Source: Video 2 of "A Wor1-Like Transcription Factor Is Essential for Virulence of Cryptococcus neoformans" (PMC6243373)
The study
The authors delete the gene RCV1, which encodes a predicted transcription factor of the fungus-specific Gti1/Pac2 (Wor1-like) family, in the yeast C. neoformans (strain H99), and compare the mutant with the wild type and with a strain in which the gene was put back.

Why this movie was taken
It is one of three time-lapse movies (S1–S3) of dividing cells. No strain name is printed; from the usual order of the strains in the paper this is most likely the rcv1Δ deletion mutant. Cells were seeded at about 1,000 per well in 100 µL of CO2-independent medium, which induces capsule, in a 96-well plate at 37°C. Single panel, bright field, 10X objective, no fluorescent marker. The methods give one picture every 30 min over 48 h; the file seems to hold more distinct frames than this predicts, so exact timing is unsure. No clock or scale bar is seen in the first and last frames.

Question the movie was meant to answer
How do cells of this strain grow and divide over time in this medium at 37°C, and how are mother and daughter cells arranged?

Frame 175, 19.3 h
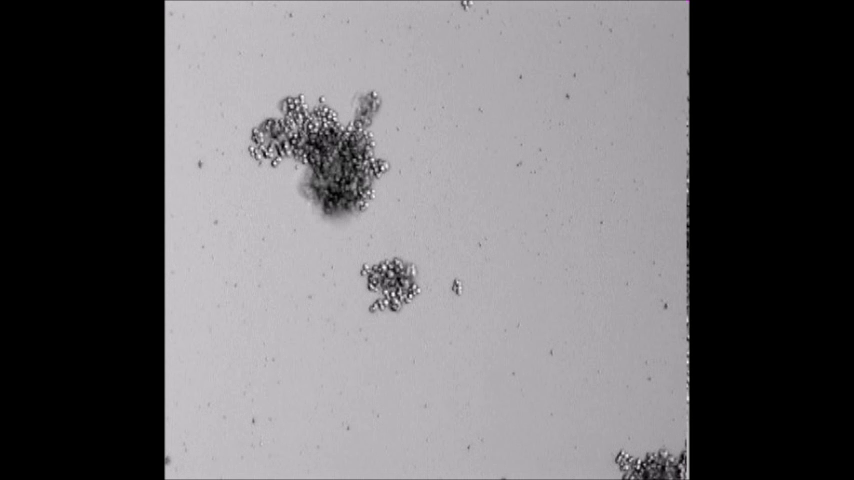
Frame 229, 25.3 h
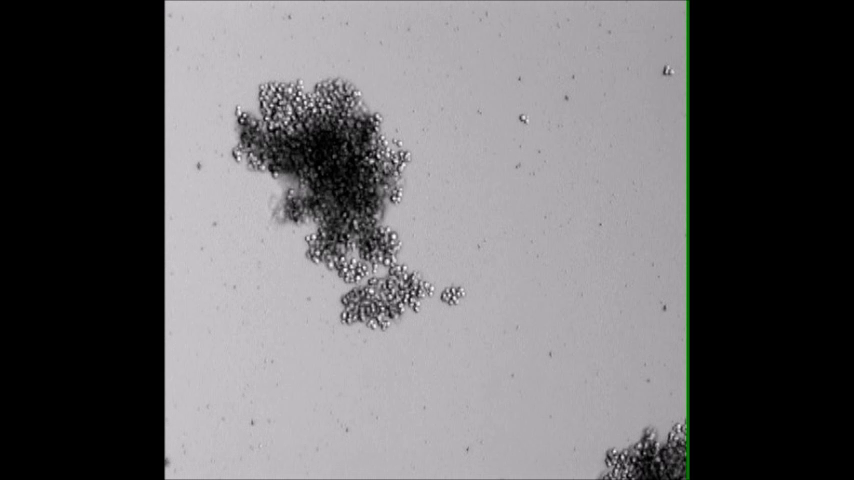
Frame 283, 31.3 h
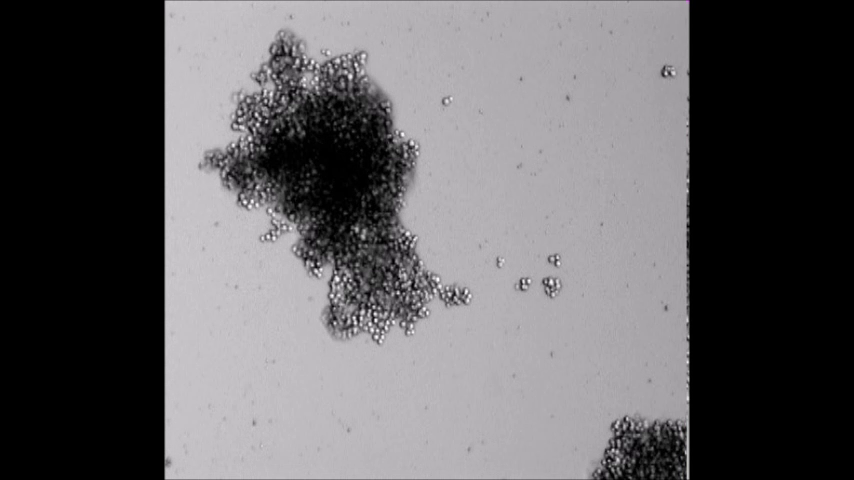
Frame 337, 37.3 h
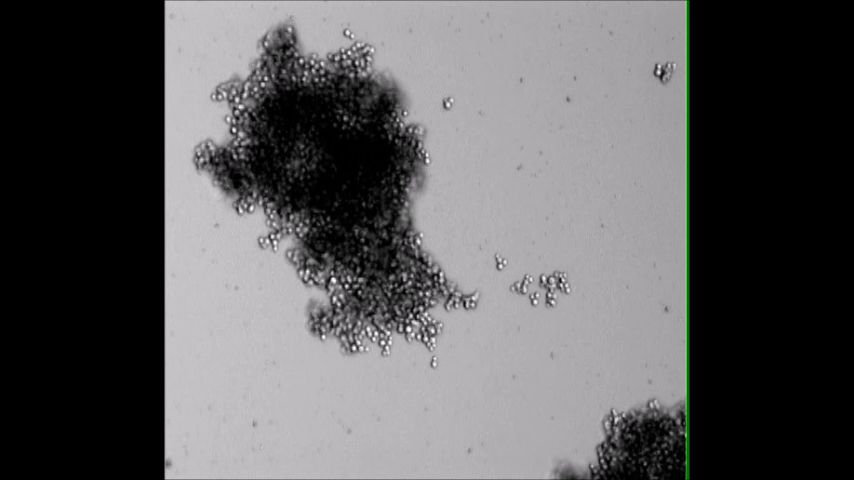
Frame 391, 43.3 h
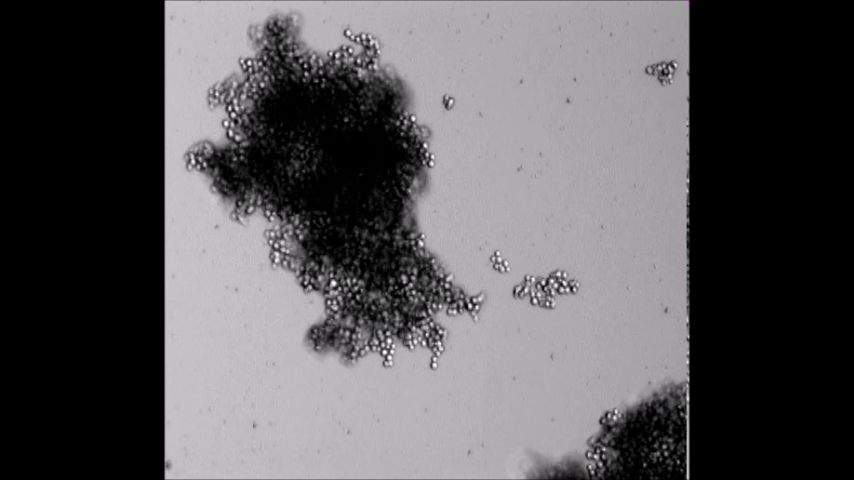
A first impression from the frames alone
Packet release is concentrated in the fast-growth period and nearly stops when the cluster is largest. Seen: packets and single cells leave repeatedly from about 17 h to 31 h, with one more probable single cell at 33.7 h. After about 35 h no new free group is evident apart from the satellite's parting, although the rim is at its longest. Inference: release tracks growth rate more than cluster size, so crowding by new buds may break the links. A separation enzyme acting slowly with time should instead keep freeing cells after budding slows. Weaker convection late in the run, or cells hidden on top of the pile, could also explain the drop.

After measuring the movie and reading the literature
Clumped yeast stop shedding packets and freeze
In one movie of yeast that stay stuck together after dividing, about 13 to 16 small groups broke off in the middle third of the run and no fresh ones were seen afterwards, while loose groups stopped drifting and the clump stopped rearranging though it still grew slowly.

What cannot be tested comes first. There is one mutant movie and one field, no block of growth, no flow marker, and no link is seen breaking. The cause is therefore inferred. The strain is also inferred, from movie order and from clumping that Videos 1 and 3 lack.

Daughters stay attached, so founders become clumps. The observation holds: all 13-16 listed births of free groups fall between 17.7 and 33.7 h, at a nearly steady 3-4 per 4 h until 32 h, and none between 34.3 and 45.7 h. An independent detector agrees: new-position objects per 4 h from 16 h were 14, 25, 15, 19, 7, 0, 0, 1, the last being a settled packet crossing a size filter. One old packet, overtaken by the clump, parts again at about 46 h. Pieces lying on the pile would be missed.

The interpretation holds in part. Growth slows, and specific growth rate after 17 h is compatible with no late births (probability 0.18; 0.47 for at most one of 16). Rim length, constant rate and optical-density gain fit poorly; area gain is borderline. Against growth alone: about a third of the optical-density gain after 16 h comes after 36 h with no fresh release; release did not rise while absolute gain more than tripled; and the fastest doubling, before 17 h, had none. One of three settled packets does not slow consistently.

Two other changes coincide. Moved-or-vanished sightings of isolated groups fall from 46 of 68 at 16-28 h to 4 of 53 at 32-36 h and 0 of 40 after 40 h. Clump texture correlation rises from about 0.5 to 0.94, in the rim alone as well, and later in the lower-right clump. A settled packet that reads 0.95 early shows the low values are not just noise, although its own value later falls to 0.79. In Video 1, still expanding, drift and rearrangement continue.

My reading is that shedding ends as clump and surroundings become mechanically quiet while growth decelerates. Bud pushing, fluid motion and sticking to the floor are not separated; the first reader's rival of weaker flow stays live, since the last two freed pieces hardly travelled.

The source paper reports sporadic release and slow growth, not the end of release; its supplementary figures do not plot it. Growth-strain fracture is known in snowflake yeast. What is left as new is the joint ending of shedding, drift and rearrangement, seen once. Several wells with tracer beads and a growth block would decide.

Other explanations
1. Weaker flow or stronger sticking to the floor as main cause (about 30%). For: drift ends with release; the two last pieces freed (frames 292, 295) settle nearby. Against: flow was never measured independently, and pieces that stay in view are selected for having stuck. Video 1 keeps drifting, but is another well and strain.
2. Tighter packing or stronger old links (about 10%). For: the clump stills while rim and area grow. Against: does not by itself stop shedding at growing rim tips.
3. Late releases hidden over the pile or close to it (about 5%). For: neither list can see pieces on the pile, and the detector ignores an 8 px margin. Against: the open field, where earlier pieces went, shows 0 new arrivals in 36-44 h.
4. An enzyme freeing cells after a constant delay: disfavoured, since freeing stops while old cells accumulate. An enzyme made only during growth is not excluded; the paper's expression table lists CHI22 endochitinase with a negative value.
5. Chance: small for rates proportional to time, rim or optical density, borderline for area gain (0.049 if the satellite counts), and not excluded for specific growth rate (0.18-0.47), which is the first reader's idea after 17 h.

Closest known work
Nearest: PMC4309424 (opened, passages). Snowflake (ace2) yeast release multicellular propagules when tension from cluster growth exceeds link strength. Same: attached daughters, packets shed from growing clusters. Differs: species and gene; the passages read do not treat the end of release as growth slows.
PMC6243373 (opened, source): reports sporadic release of groups; not its timing.
PMC4168977 (opened, passages): links break by strain or cell death; at constant death rate larger clusters should release more, which the late clump here does not.
PMC12180493 (opened, passages): living yeast clusters above a threshold size drive buoyant flows that need nutrients; a lead for fading drift, in much larger clusters.
No Cryptococcus paper on timing of release was found in the searches made. Left as new: the end of shedding together with stilling of the clump and drift, in one field.

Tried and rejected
Repeated frames making late pictures quiet: rejected, only distinct pictures compared. First segmentation failed after 32 h because the large clump biased the fitted background; replaced by a fixed early background. Missed small late pieces: an independent, more sensitive detector found none in the open field. Texture freezing as an effect of the dark core: rejected, the rim alone shows it. Release proportional to rim, time or absolute growth: disfavoured. Limits kept: the moved-or-vanished measure also counts merging and segmentation changes, so Video 1 values are upper bounds; texture change mixes motion with growth of the clump, so it is not a pure measure of motion.

